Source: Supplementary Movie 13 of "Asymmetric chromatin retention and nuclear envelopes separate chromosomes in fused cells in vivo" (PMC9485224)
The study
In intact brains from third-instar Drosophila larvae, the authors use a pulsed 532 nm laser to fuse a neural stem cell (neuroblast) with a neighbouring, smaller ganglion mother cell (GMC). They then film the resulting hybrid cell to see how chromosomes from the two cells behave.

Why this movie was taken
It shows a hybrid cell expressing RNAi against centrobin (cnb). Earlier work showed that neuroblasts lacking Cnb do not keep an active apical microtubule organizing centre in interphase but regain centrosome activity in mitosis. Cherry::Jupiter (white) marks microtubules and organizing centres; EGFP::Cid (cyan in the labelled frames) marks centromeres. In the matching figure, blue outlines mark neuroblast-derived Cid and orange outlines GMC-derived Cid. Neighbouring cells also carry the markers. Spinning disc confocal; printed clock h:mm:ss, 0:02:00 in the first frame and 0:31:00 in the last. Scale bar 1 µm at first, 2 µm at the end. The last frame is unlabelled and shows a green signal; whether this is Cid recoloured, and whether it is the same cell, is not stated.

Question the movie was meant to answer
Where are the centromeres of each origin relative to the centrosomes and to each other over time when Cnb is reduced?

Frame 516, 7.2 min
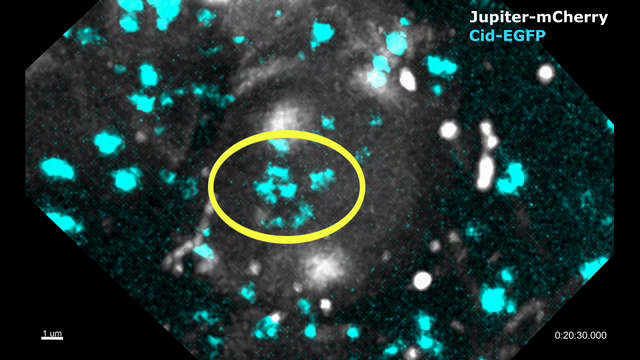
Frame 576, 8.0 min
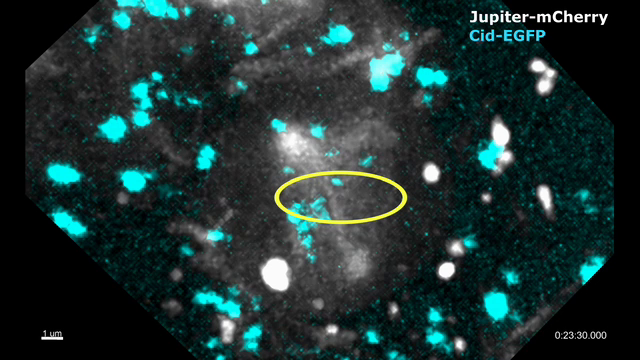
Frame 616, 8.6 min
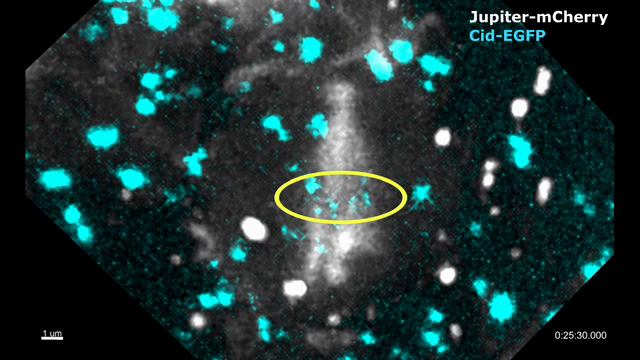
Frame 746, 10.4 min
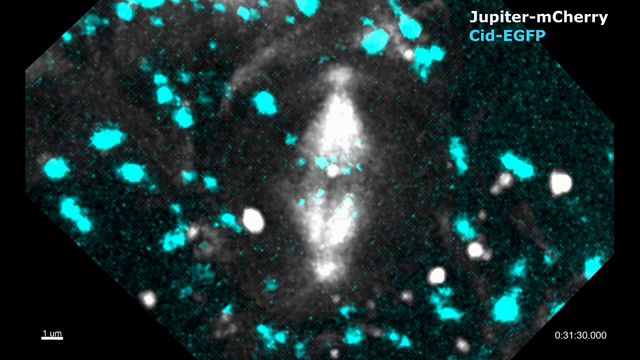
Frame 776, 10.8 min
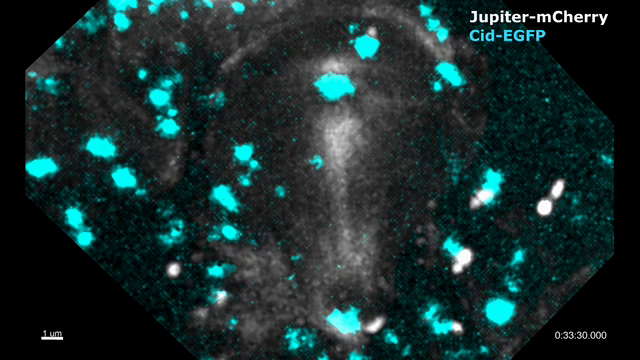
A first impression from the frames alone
A neuroblast-side centrosome changes poles, probably giving a 1:3 centrosome split on a bipolar spindle. Four Jupiter foci, two on each side, are visible in the segmented view by 18:00-23:30 on the printed clock. One neuroblast-side focus then grows a separate microtubule arm. At 25:00 this arm points sideways past the centromeres, and by about 27:30 it has joined the GMC-side fork to make one pole. Surplus centrosomes are known to cluster in other cells through minus-end motors. Here the movement is not symmetric: one former partner stays and the other crosses about 8 µm, within about 4 min. The neuroblast-side pole, which the larger daughter inherits, would then keep a single centrosome and the small daughter would receive three. That could be chance, or it could mean that one neuroblast centrosome is anchored at the apical cortex and the other is free. The parental origin of each centrosome is inferred.

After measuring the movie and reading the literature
One stem-cell centrosome crosses to the opposite pole
In one fused fly brain cell, two microtubule centres start on the stem-cell side and two on the other side; within about three minutes one from the stem-cell side swings around the chromosomes to the other side, so the two-poled spindle probably, but not provably, has one centrosome at one pole and three at the other.

What could not be tested comes first. There is no centriole marker in this movie, no z-stack, and no second cnb RNAi hybrid, so a 1:3 centrosome split was counted directly in 0 of 1 cell, and no cause or bias can be tested.

What is seen, in 1 of 1 cell, is a crossing. By 18:00 four microtubule foci are visible, two on the neuroblast side and two on the GMC side. The neuroblast-side foci begin as a close pair near the upper cortex and move apart. The authors' Fig. 5b tracks label two endogenous centrosomes at the top and two GMC ones at the bottom. From 23:30 the outer upper focus leaves, trailing an arm of microtubules past the centromeres at about 2-2.5 µm per 30 s. By 27:30 it lies 1.6 µm from the lower tip and 10.3 µm from its former partner, a net move of 8.6 µm in projection. The merge view shows the same event. Both lower tips remain below as it passes.

Some measurements qualify this. The partner also moves about 4 µm, so it is not simply fixed. The tip dims during the crossing, automatic tracking lost it, and the poles later appear as single bodies. That one pole holds three centrosomes is therefore an inference. Wild-type hybrids nearly always hold four Asl-positive centrosomes, which makes 1:3 the simplest count here.

The likeliest reading, about 70%, is ordinary: neuroblasts keep one centrosome apical and place the other basally. Here the second one makes that trip late, after GMC centrosomes are already on the basal side. A similar swing occurs in 1 of 5 other movies opened, wild-type Movie 12, so loss of Cnb does not seem to be required; Movie 5 does not show it. Apical anchoring or directed inheritance remains untested.

The paper reports that X-type spindles merge by placing two MTOCs at each pole, and its scheme holds only 2:2 arrangements, although 5 of 9 X spindles were 'not clear'. Its Fig. 5b tracks end before this crossing; Supplementary Fig. 5 shows comparable migrations ending 2:2. I found no 1:3 in the parts read; the last quarter of the text was not read. The nearest opened paper, on tetraploid human cells, already describes 1:3 on bipolar spindles about as often as 2:2 in one line.

What is left as new is small: a live, probable exception to the 2:2 scheme in one fly stem-cell hybrid.

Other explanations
(1) Apical anchoring or polarity-directed 1:3 sorting as a new property of hybrids (about 10%). For: the inner focus ends at the upper pole. Against: it moves 4.1 µm during the swing (a check points), no cortical marker, n = 1; an anchored apical partner with a basal second centrosome is already ordinary neuroblast biology.
(2) Chance clustering, random 2:2 or 1:3. Cannot be separated from the main reading with one cell; nearly equal symmetric and asymmetric frequencies are reported in tetraploid DLD-1 cells.
(3) Final 2:2 or other count, because the two lower bodies are parts of one centrosome, or an upper body is double (about 15-20%). For: the two lower foci differ in brightness and the smaller appears beside the larger at about 14:30-17:00; one of the ten or so hybrids scored in Fig. 3c had three centrosomes. Against: nearly all scored wild-type hybrids had four Asl foci, though that was not this cell.
(4) Acentrosomal bundle or neighbour (about 5%). Against: the tip is a bright focus for 10 min before an arm forms, and the arm is continuous with the spindle.
(5) View rotation, drift or splice (under 3%). Against: even 30 s steps across the swing, surroundings do not turn with it, the merge view agrees.

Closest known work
Nearest opened: PMC7250578 (matching passages). Newly tetraploid human DLD-1 and RPE-1 p53-/- cells put four centrosomes 2:2 or 1:3 on bipolar spindles; in DLD-1 nearly equal numbers. Same: four centrosomes, bipolar, 1:3. Differs: cultured human cells, centrin counted, no known parental origin or stem-cell polarity. Left as new: one live fly stem-cell hybrid in which the crossing focus comes from the neuroblast side; the 1:3 itself remains inferred.
PMC9485224 (source, opened): centrosome migration and merging of X-type spindles; only 2:2 classes named.
PMC7433902 (abstract only): Polo/Centrobin and neuroblast centrosome asymmetry.
PMC11287020, PMC3208627, PMC4802056 (abstracts only): clustering of surplus centrosomes, kinesins, HSET.
Five completed searches returned no paper on 1:3 splitting in fly neuroblasts; a sixth, on polyploid neuroblasts, could not run, so absence is weakly supported.

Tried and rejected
Automatic peak tracking held until 23:30, then lost the moving tip and drifted along the spindle; replaced by hand-placed, overlaid points, which have no independent error estimate. Counting foci per pole in late mitosis failed: one body per pole. A single bright upper focus at 35:30-37:00 fits one upper centrosome but does not prove it. Artefact checks (repeated frames, clock jumps, rotation, debris at the tip) do not explain the swing. Movie 5 as a repeat was rejected: its neuroblast pair forms its own spindle and the GMC pair joins from below.

